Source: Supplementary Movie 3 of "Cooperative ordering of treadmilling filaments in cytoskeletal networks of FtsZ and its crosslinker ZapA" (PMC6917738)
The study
The authors rebuild part of the bacterial division machinery outside cells, from purified proteins on a flat supported lipid bilayer, and test how the FtsZ-binding protein ZapA affects FtsZ, a tubulin homolog whose filaments treadmill (grow at one end, shrink at the other). There are no cells in the movie.

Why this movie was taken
It is the with-ZapA counterpart of a movie of FtsZ and its membrane anchor FtsA alone. FtsZ (1.5 µM, 30% fluorescently labelled), FtsA (0.5 µM) and ZapA (6 µM, not shown in a channel of its own) are imaged by TIRF microscopy with ATP and GTP. Three panels show the same field: left, raw FtsZ fluorescence (gray); right, spots obtained by subtracting consecutive frames, green where intensity rose (growing ends of filament bundles) and magenta where it fell (shrinking ends); middle, the two overlaid. The colours are computed, not separate dyes. The printed clock runs from 0.00 to 2.97 min over 100 frames, about 1.8 s apart; how long after mixing it starts is not stated. Scale bar 10 µm.

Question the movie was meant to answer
With ZapA present, how do the growing and shrinking ends move along the FtsZ bundles, in which directions relative to each other, and how fast?

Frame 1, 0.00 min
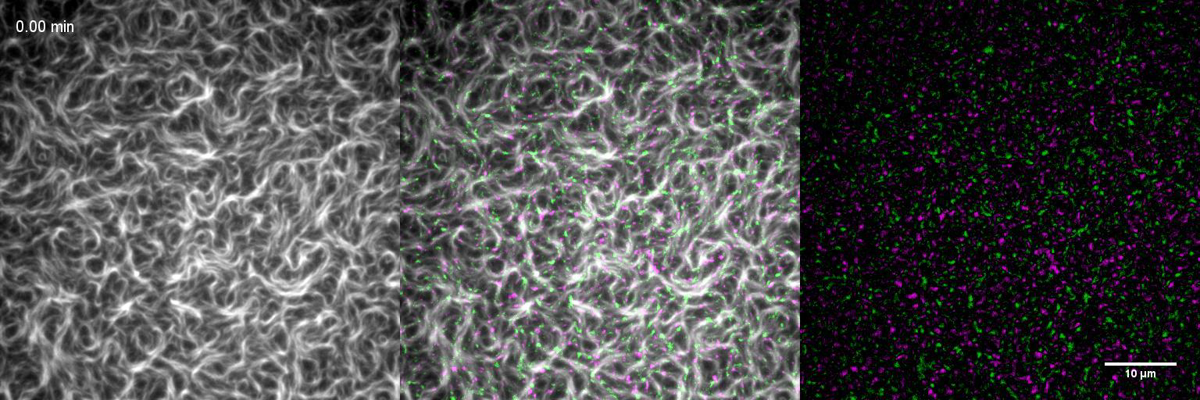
FtsZ has already assembled into a dense, membrane-bound network that is exchanging subunits throughout. This is a minimal version of the scaffold that organises bacterial division. FtsZ binds GTP and polymerises into polar filaments; hydrolysis weakens subunit contacts, so filaments gain subunits at one end and lose them at the other. They treadmill: the polymer pattern advances while each subunit stays put until it leaves. FtsA, with ATP, inserts an amphipathic helix into the bilayer and holds FtsZ's C-terminal tail there. From other work, ZapA is a tetramer that bridges neighbouring filaments; it is unlabelled here, so its binding can only be inferred.

The FtsZ bundles curve, branch and merge, enclosing small dark gaps and forming loops and swirls a few micrometres across. Brighter cables probably contain more filaments side by side, as crosslinking would favour. Growth and shrinkage spots lie all over this network, intermingled along the same bundles, so assembly and loss are happening together, although a bundle shifting sideways could also create such a pair. One frame gives neither direction nor speed. The experiment asks whether, with filaments crosslinked by ZapA, both kinds of end still travel along the bundles, whether they run together or in opposition, and how fast.

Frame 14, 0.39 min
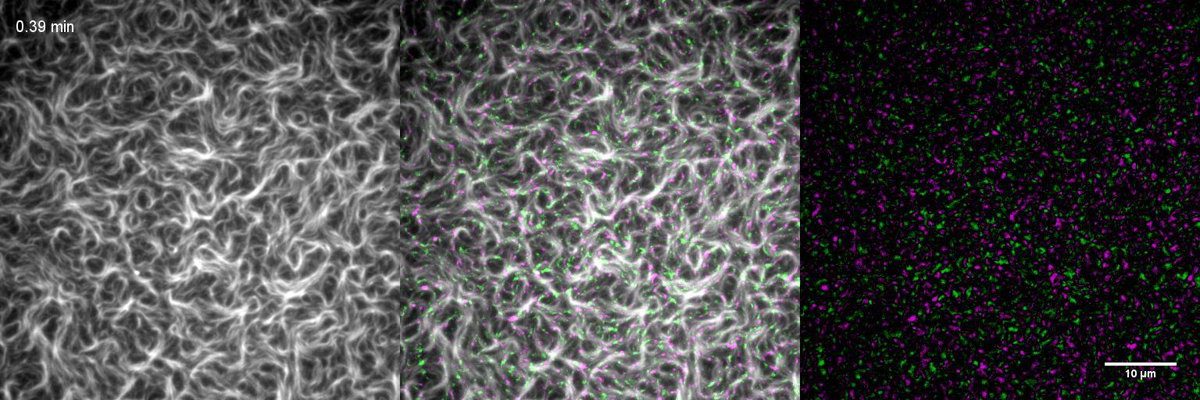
The FtsZ network holds its layout while filament ends run along its bundles. After 23 s most of the pattern is unchanged: the bright cables near the centre remain, and the large cup-shaped swirl below and to their right keeps both its rim and its inner fold. Smaller bundles change; the hooked bundle above centre loosens, while a ring about 1.7 µm across, above and to the right of centre, becomes clearly closed.

Followed from frame to frame, growth and shrinkage spots travel rather than merely flicker, typically at about 55 nm/s and more often along the local bundle than across it, as treadmilling predicts. One shrinking end below and left of centre covers about 1 µm. The spots stay intermingled with no advancing front and the network shows no clear net gain or loss, so assembly and disassembly look roughly balanced.

In another reconstitution FtsZ subunits stayed in filaments for about 11 s (PMC5979038), so the surviving cables probably contain largely replaced subunits. New filaments may join along existing neighbours, with ZapA crosslinks helping to preserve the track, but this movie alone cannot assign that stability to ZapA.

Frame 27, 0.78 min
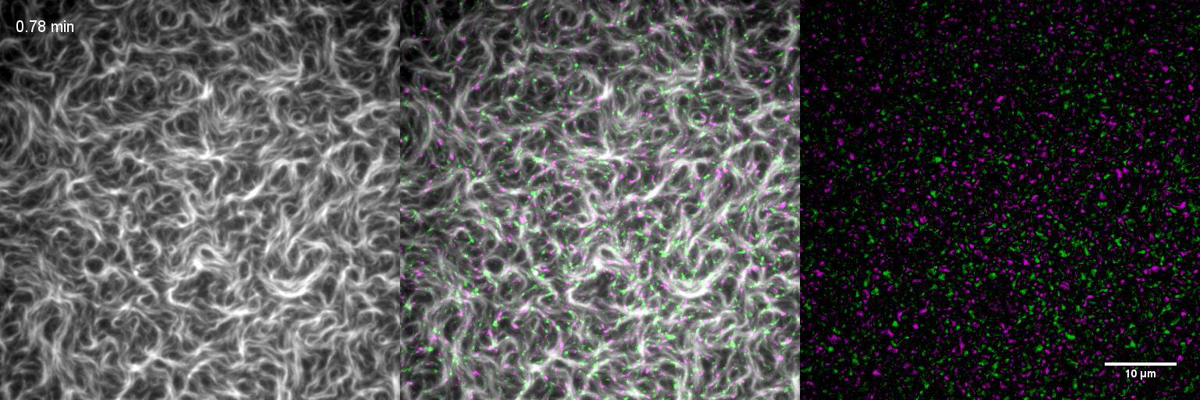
FtsZ bundles are remodelled piece by piece while the network around them persists, because ends keep travelling through it. The bright diagonal cable near the centre breaks up at its lower end but stays bright along its upper part, and the hooked bundle beside it dims. The horizontal cable above centre hardly changes, and the cup-shaped swirl below right keeps its shape with a slightly brighter rim. A round FtsZ-free gap in the lower left, already present, becomes more sharply ringed.

The small ring above and to the right of centre shows treadmilling directly: a growing end runs about a quarter of the way round it in 18 s, at about 60 nm/s along the rim. A closed bundle can therefore keep its outline while its filaments are renewed around the circumference.

Elsewhere growing and shrinking ends move at about the same speed as before, roughly 55 nm/s, or about a micrometre over this interval, so local rerouting of this size needs nothing faster than treadmilling. New filaments probably align along curved neighbours, perhaps held by ZapA, though lateral bundle movement could contribute.

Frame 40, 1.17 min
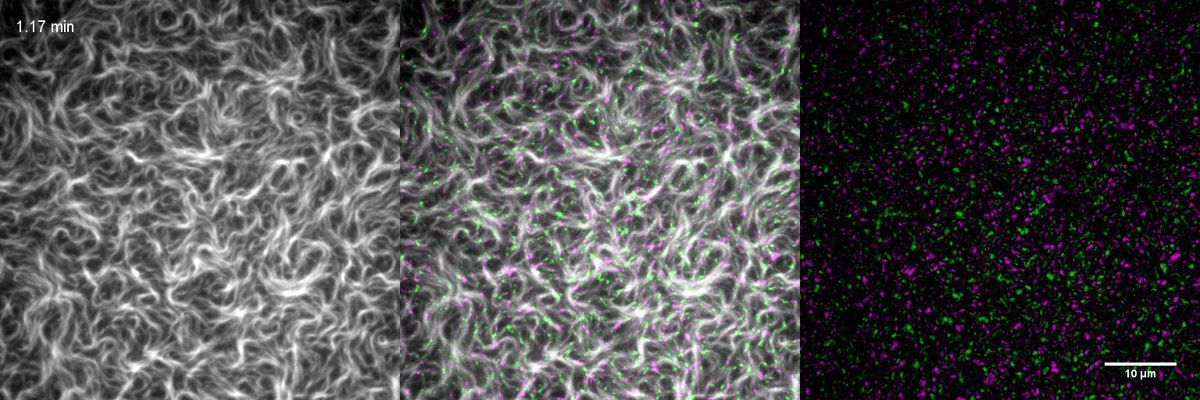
FtsZ keeps rerouting bundles locally while larger tracks and openings last, so the architecture outlives the filaments that pass through it. The round gap in the lower left stays open; the bundle on its left rim brightens into a thick cable, while the one leading off its right side starts to lose FtsZ over the last ten seconds. The upper part of the diagonal cable near the centre dims as its lower junction brightens again. The swirl below and right of centre keeps its cup, with curved strands still arching above it, and the horizontal cable above centre is unchanged.

On the small ring above and to the right of centre, shrinking ends now move the same way round as the growing end did earlier, at about 55 to 75 nm/s. This is what treadmilling predicts when the filaments in a ring share one polarity.

Across the field, neighbouring growing and shrinking ends less than a micrometre apart more often run the same way than in opposition, although opposed pairs also occur. Most bundles therefore probably contain a majority polarity rather than filaments of a single orientation. Growth and loss stay interspersed without a lasting one-sided zone, again suggesting near balance.

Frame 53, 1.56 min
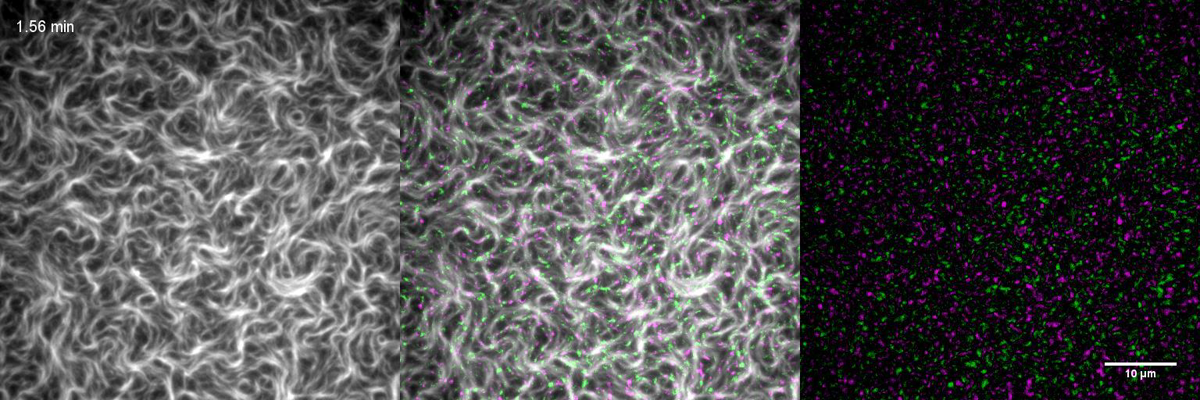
FtsZ continues to rebuild individual bundles without rebuilding the network, and one pair of ends now shows how. Below centre toward the right edge, a growing end runs ahead of a shrinking end along one track, the two about 1.3 µm apart and moving the same way at roughly 50 to 70 nm/s. They could be the front and back of a single treadmilling filament or of a short group of aligned ones.

The small closed ring above and to the right of centre stays closed throughout these 23 s, longer than the roughly ten-second subunit lifetime measured elsewhere, and both growing and shrinking ends move the same way round it. Its filaments are thus renewed by treadmilling around the circumference.

Near the centre, FtsZ collects at the lower end of the old diagonal cable to make a bright, branched bundle, while repeated loss just below it starts to open a dark space. The horizontal cable above centre persists, and the lower rim of the swirl below right broadens. A strong loss site near the right edge lasts about twenty seconds and moves about a micrometre meanwhile, at about the treadmilling speed, as expected if the trailing ends of several aligned filaments retreat together. Elsewhere gain and loss remain interspersed, with no field-wide direction.

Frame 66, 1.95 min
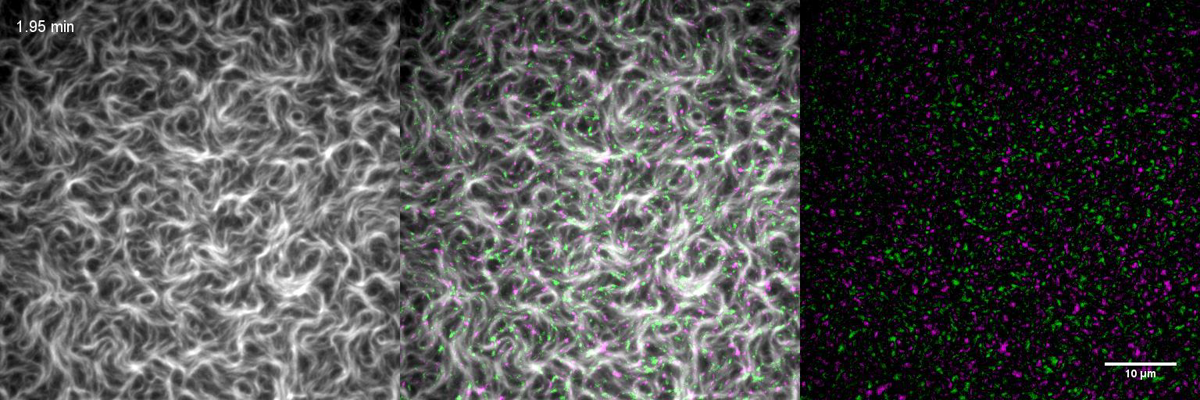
FtsZ bundles keep exchanging position within a network that neither visibly thickens nor empties, so turnover looks close to steady. Just above the middle of the field, continued loss clears a dark gap, and the strands bordering it form brighter arcs. In the swirl below and right of centre, the lower rim fills in to become a thick, bright crescent, probably because filaments arriving along the curve join side by side. The horizontal cable above centre persists.

The small ring above and to the right of centre also persists, with its outline if anything clearer. Its closed shape has now outlasted several subunit lifetimes, so even a bundle under 2 µm across can be kept by replacement. ZapA bridging could help new filaments follow the existing track, but nothing here isolates its effect.

Growing and shrinking ends still travel at about 55 nm/s, and neighbouring pairs run the same way about three times as often as in opposition. One cluster of loss near the lower centre recurs for about seven seconds without moving, so it is not a single travelling end; several filaments may be shortening through the same place.

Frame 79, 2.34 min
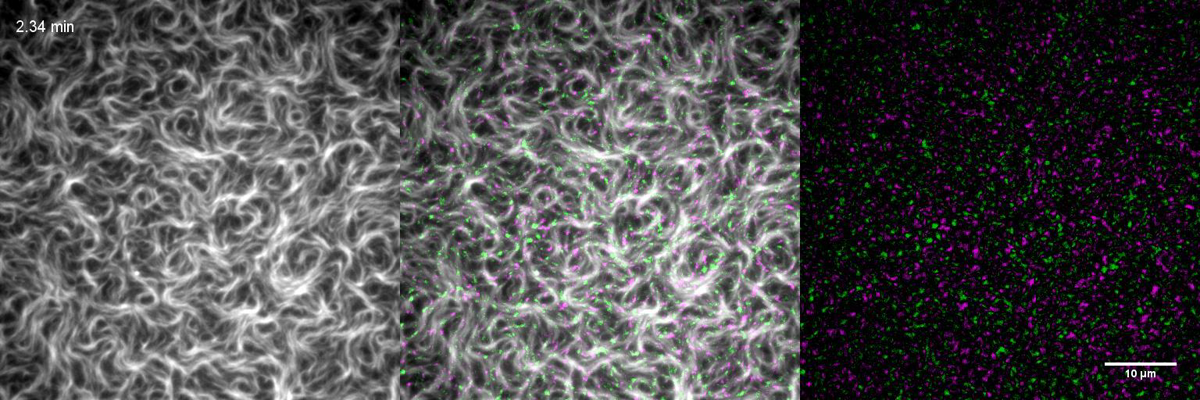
FtsZ rings sharpen as ends circulate around them, which suggests that curved tracks guide the filaments that replace them. Left of centre, a ring about 2.5 µm across near mid-height becomes more distinct, and the ends that can be followed on it run the same way round. A second ring nearby, in the upper part of the field, stays open. The small ring above and to the right of centre also persists. These rings probably consist of filaments that share one polarity.

The broad swirl below and right of centre behaves differently. Its bright lower crescent thins while its left side brightens, so it becomes rounder and more evenly bright, yet ends run around it in both directions in similar numbers. It is therefore not one rotating vortex but a curved bundle of mixed polarity.

In other reconstitutions membrane-bound FtsZ forms treadmilling rings even without FtsA, so the tendency to circle is intrinsic to FtsZ (PMC5979038). Something similar probably operates here, so crosslinking by ZapA has not straightened every bundle. Bending of existing bundles could also help to close a loop.

The horizontal cable above centre persists, and turnover continues without a clear net change.

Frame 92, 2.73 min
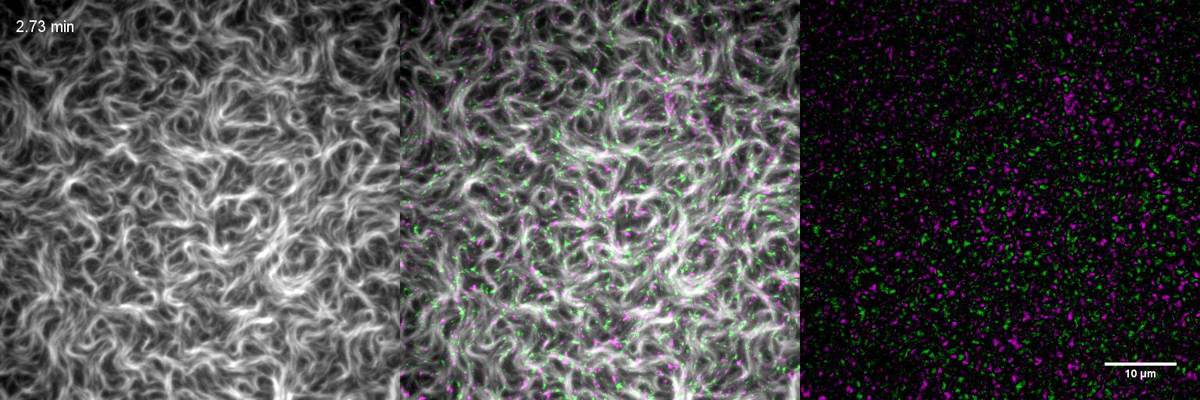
FtsZ loops hold their shapes while filament ends pass around and through them. The broad loop below and right of centre stays round, with its lower and left sides brightest, and ends still run round it in both directions. The mid-height ring left of centre loses some contrast but remains closed, and the ends followed on it keep circulating one way; the smaller ring above and to the right of centre is unchanged. The arcs around the dark gap just above the middle of the field persist.

Loss recurs above and right of centre for about sixteen seconds, forming a patch about 2 µm long by the end. It lies along one bundle, and its centre shifts by about a micrometre in the same period, at a pace comparable with single ends. Several aligned filaments there are probably shortening in succession, their trailing ends close together; a bundle sliding aside is the alternative. Similar accumulations of both gain and loss occur elsewhere, so this is an ordinary feature of a bundled network rather than a special event.

Elsewhere gain and loss stay intermingled, their ends still moving at about 55 nm/s, with no visible net change.

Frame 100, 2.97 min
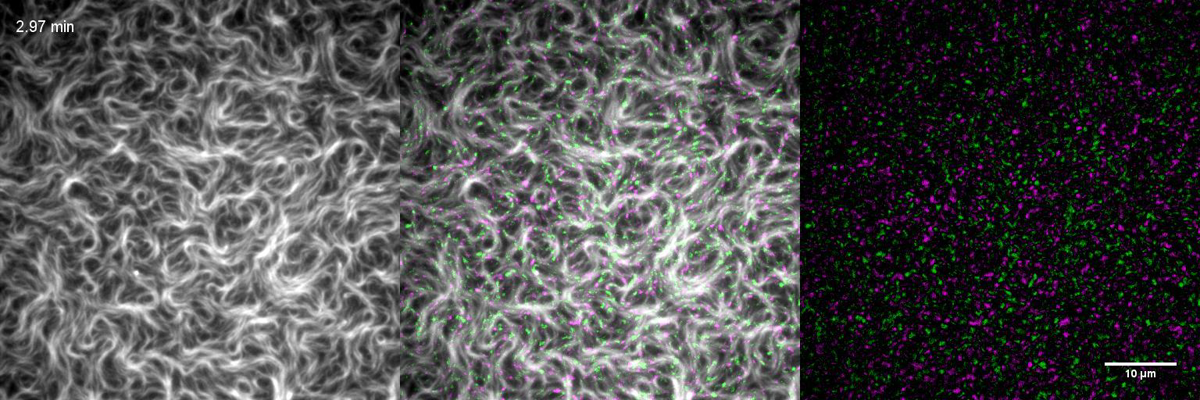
FtsZ is still turning over at close to steady state as the recording ends, with bundle shapes changing more slowly than the filament ends move. Over these 14 s the broad loop below and right of centre, the small ring above and to the right, the round gap in the lower left and the bright arches left of centre all persist. The arcs around the central gap and the horizontal cable above centre dim somewhat, and the mid-height ring left of centre becomes less distinct, so individual bundles continue to lose filaments while others hold.

The loss patch above and right of centre fades within about six seconds, so that disassembly was local and self-limiting rather than the start of a collapse. Growth and loss spots remain interspersed and the network's density holds.

Both kinds of end therefore stay active with ZapA present and move at similar speeds, about 55 to 60 nm/s in this last interval. Close neighbours have tended over the movie to run the same way rather than in opposition, though less clearly toward its end. Bundles outlast the ends that travel along them. Whether ZapA causes that persistence needs the matching movie without it.

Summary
FtsZ filaments, anchored by FtsA to the bilayer, form a membrane-bound network already dense at 0.00 min. A companion movie of the emerging pattern contains this same field at about 3.6 to 6.6 min on its own clock. From other work, GTP hydrolysis drives treadmilling, while ZapA tetramers bridge neighbouring filaments (PMC12216130); here ZapA is unlabelled.

Growing and shrinking ends travel through the network throughout, but bundles change slowly. A ring about 1.7 µm across above and right of centre and a round gap in the lower left last to the end. A swirl below and right of centre keeps its cup until about 1.4 min, fills its lower rim by 1.8 and is rounder by 2.34. The diagonal cable near the centre is rebuilt into arcs around a dark gap by 1.95. Brightness and speeds stay steady, but bundles widen and align slightly, by about a tenth, so turnover is near steady state while the architecture still coarsens slowly.

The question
Both kinds of end move along the bundles at the same speed, within error. Followed individually, growing ends have a median of 54 nm/s and shrinking ends 57; the sustained part of the motion is nearer 40 to 50 nm/s, because crowding inflates single estimates. Another reconstitution gave about 55 to 60 nm/s for single filaments (PMC5979038). About half the steps lie within 30° of the local bundle, against a third by chance.

Neighbouring growing and shrinking ends less than 1 µm apart run the same way in 46% of cases and in opposition in 17%, against 25% each by chance; beyond about 2 µm there is no relation, and there is no field-wide direction. One pair toward the right edge shows growth leading loss by about 1.3 µm from 1.2 to 1.5 min. Bundles thus have a local majority polarity, with opposed filaments present.

In the matching movie without ZapA, ends move at 61 to 63 nm/s, so ZapA does not greatly slow them, but the pattern persists far less: its correlation after 23 s is about 0.4, against 0.86 here, and after 90 s near zero, against 0.64. The authors' bleaching movie shows recovery with a half-time of about 7 to 8 s with or without ZapA. ZapA therefore appears to stabilise the tracks rather than the subunits, though each condition is a single field.

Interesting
1. Bundle shapes remember for minutes while subunits exchange in seconds. Existing filaments probably guide their replacements, with ZapA holding new ones to the track. The persistence and its dependence on ZapA are fairly certain; the mechanism is a guess. Test: bleach a loop and ask whether its shape recovers, across ZapA concentrations and with a non-crosslinking mutant.

2. Small rings and the large swirl differ. On two rings, about 1.7 and 2.5 µm across, most ends run one way (9 of 10 and 28 of 37), whereas on the swirl they divide evenly (88 and 87). Small rings may sort filaments by polarity while wide ZapA bundles tolerate both; a cryo-EM structure shows ZapA binding antiparallel FtsZ pairs (PMC12216130). Only three structures were compared. Test: measure polarity against ring size while titrating ZapA.

3. Travelling ends turn to both sides equally with ZapA, but without it about 63% turn the same way. Bundling may override the filaments' intrinsic handed curvature. Confidence is moderate, from one field each. Test: measure turning bias and bundle width together across ZapA concentrations.

